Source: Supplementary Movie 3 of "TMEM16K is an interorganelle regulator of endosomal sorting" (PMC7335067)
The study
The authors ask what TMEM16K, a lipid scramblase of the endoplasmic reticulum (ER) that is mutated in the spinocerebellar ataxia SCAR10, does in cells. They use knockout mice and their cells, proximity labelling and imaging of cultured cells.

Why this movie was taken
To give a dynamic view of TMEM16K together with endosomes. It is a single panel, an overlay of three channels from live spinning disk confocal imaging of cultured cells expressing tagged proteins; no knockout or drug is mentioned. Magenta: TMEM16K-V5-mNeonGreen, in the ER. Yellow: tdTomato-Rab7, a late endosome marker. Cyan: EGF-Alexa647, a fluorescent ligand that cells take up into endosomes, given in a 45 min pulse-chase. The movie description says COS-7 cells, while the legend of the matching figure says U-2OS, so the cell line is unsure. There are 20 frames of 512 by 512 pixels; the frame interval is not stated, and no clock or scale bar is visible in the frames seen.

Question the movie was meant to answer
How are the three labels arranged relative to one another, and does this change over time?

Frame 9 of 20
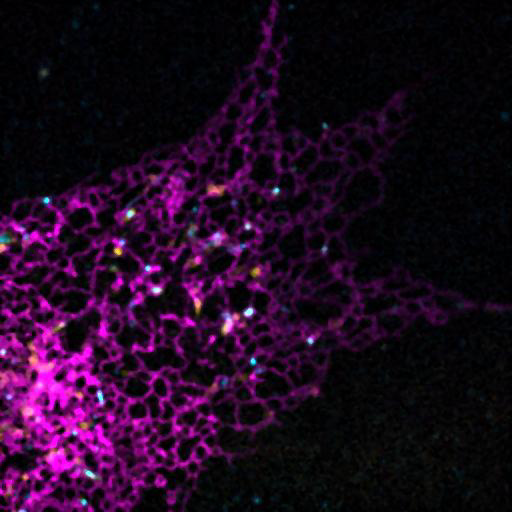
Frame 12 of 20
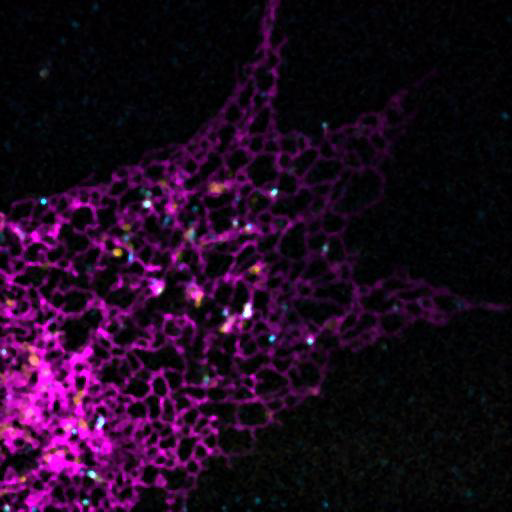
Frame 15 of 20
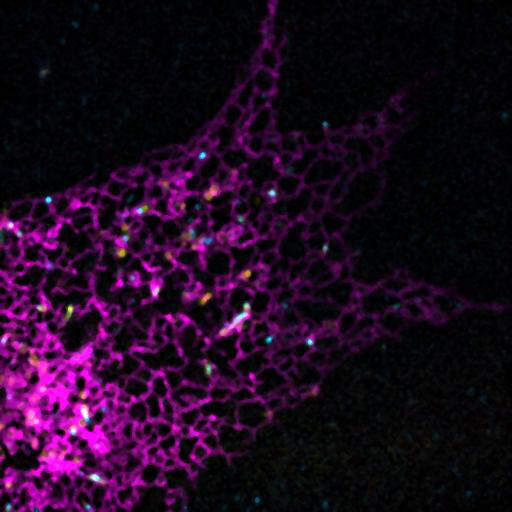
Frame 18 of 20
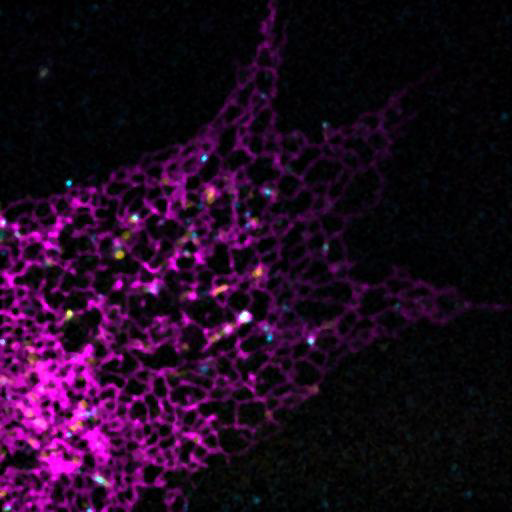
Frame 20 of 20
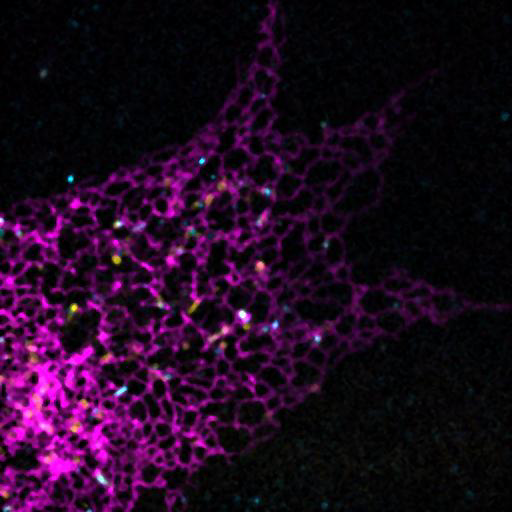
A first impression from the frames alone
An EGF–Rab7 rod polarises its cargo, thins and separates into an EGF-rich body and an EGF-poor Rab7 piece. Frames show a bright EGF endosome and a Rab7 structure come into contact (about frame 10) and form a straight rod (13–15). EGF concentrates at the outer end while Rab7 runs along the length. EGF then withdraws into a compact outer body (16–18), and a gap is present by frame 20. EGF clears from the bridge before Rab7 does, the order expected if cargo is sorted before a membrane break. From other work, late endosomes can bud at ER contacts while EGF stays in the parent. Inference: sorting-coupled fission near TMEM16K-labelled ER. Because the two parts began as separate objects, a kiss-and-part encounter on one track is equally possible, and contact, exchange and resplitting would be the more unusual reading.

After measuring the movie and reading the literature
Two endosomes touch, then part with contents unchanged
In one encounter, an EGF-filled endosome and a stretched Rab7 compartment line up end to end for about three frames and come apart again, and the Rab7 piece carries about as much EGF afterwards as before, so the pictures give no sign that cargo was sorted out of it before a membrane cut.

First, what cannot be tested: the movie has no membrane dye, microtubule label, depth information or stated frame interval, and it holds one such event in one cell. Cause and membrane continuity stay open.

What is seen is a real sequence of shapes. A bright EGF endosome, nearly still since frame 1, and an inner Rab7 structure that already holds some EGF form one straight Rab7-labelled object in frames 14-16 and are two objects from 17, with a clear gap at 19-20. EGF in the gap reaches background two to three frames before Rab7. So far the first reader was right.

Sorting before fission predicts that EGF moves to one end, that the bridge thins and that the Rab7 piece loses EGF. EGF was at the outer end before contact, since that endosome was already there, and the space between was already EGF-poor in frames 9-12. The inner piece does not narrow; it lengthens. Its EGF is 3.2-3.4k in three frames before and 3.3-3.8k in four after, a change of +7% (-3 to +17%), and EGF/Rab7 stays at 0.29-0.34. The same measure registers a visible EGF change on the same object at frames 8-10. Against this, clipping touches 7-17% of its pixels, and a mask grown by 2 px shows EGF/Rab7 falling from 0.28-0.35 to 0.22-0.28. A modest loss is therefore not excluded; the large withdrawal described by the reader is not seen.

The simplest account is that separate late endosomes slid into contact and slid apart (about 75%). Sliding the separated inner piece outward reproduces frames 13 and 15 as well as real neighbouring frames match, but 14 and 16 less well, and it needs a dimmer outer piece. The inner end retreats as the gap opens. Sliding an EGF-poor piece off an EGF-rich one also makes EGF fade before Rab7. Touch-then-part patterns recur in this cell, 23 of 33 label merges, but only 11 of 33 with contact of three frames or more, and flicker contributes.

TMEM16K signal beside the rod is higher than on most random lines, which fits an ER tubule there but does not show that it cuts anything.

The paper reports only dynamic movements and contacts. Fig. 5b shows another spot, Fig. 4e population colocalization, and Supp. Fig. 5 fixed cells. Kissing of late endocytic organelles (PMC5026700) and fission of Rab7 buds at ER contacts (PMC9274145) are established. Nothing new is left beyond one more example.

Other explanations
1. Brief membrane link with little net exchange, then re-splitting (about 12%). For: continuous Rab7 in 14-16; EGF stretches inward at 15-16; frames 14 and 16 fit sliding less well. Against: inner EGF changes by only +7% (-3 to +17%). Needed test: membrane dye or photobleaching across the rod; cannot be run.

2. Sorting-coupled fission near ER, the reader's inference (about 6%). For: EGF leaves the bridge before Rab7; a TMEM16K line beside it; EGF/Rab7 of the inner piece falls in the grown mask. Against: EGF was outer, and the gap EGF-poor, before contact; the pieces began apart; no thinning; the main mask shows no EGF loss. EGF fading before Rab7 is also expected when an EGF-poor piece slides off an EGF-rich one. Needed tests: ER position at the break, knockout cells; cannot be run.

3. Imaging artefact or overlap in depth as the whole explanation (about 7%). For: clipping, chroma subsampling, and probable channel lag on small moving spots (frame 14: EGF at 239,296, Rab7 at 246,302). Against: a slow rod seen in two channels over at least three frames. A single plane cannot rule out passing over one another.

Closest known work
PMC5026700 (opened), nearest in kind: live late endosome-lysosome kissing and fusion with content transfer in NRK cells, with tubules that retract or break off. Same: late endocytic organelles meet, and transient (kissing) contacts are described. Differs: there transfer is shown; here none is detected and membrane fusion is not shown.
PMC9274145 (opened): COS-7, Rab7 endosomes every 2 s, line scans before and after bud fission; says fission at WASH-marked buds is regulated by ER contacts. Same label and method. Differs: buds grow from one endosome; here two objects began apart.
PMC9359993 (opened in part): FERARI kiss-and-run of Rab5 or Rab11 vesicles on sorting endosomes with cargo flow. Differs in compartment and in having flow.
PMC4634643 (Rowland 2014, not opened; cited): ER contacts and endosome fission.
PMC5412567 (abstract only): spastin/IST1 at ER contacts and tubule fission.
PMC8186482 (abstract only): tethered late endocytic organelles.
Left as new: nothing beyond one more example of contact and parting, in cells expressing TMEM16K.

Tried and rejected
- Corridor integrals: inner EGF contaminated by a small spot at (227,312) in frames 9-13; replaced by the segmented inner object.
- Frames 14-16 give no separate inner object and are not used for content; at threshold 25 frames 13 and 18 are also joined.
- Outer-body EGF: clipped and joined by small spots, so not used to claim or deny transfer.
- '23 of 33 merges then split' as proof that such encounters are ordinary: weakened. It includes flicker and overlap, and drops to 11 of 33 for contacts of 3 frames or more and to 2 of 5 at the highest threshold. It is support only.
- Earlier statement that a change of more than about a fifth would be seen: kept only for inner EGF in the main mask; the grown mask shows a ratio fall of about that size.
- Physical size: the Fig. 5b scale bars disagree by my reading, so lengths stay in pixels.

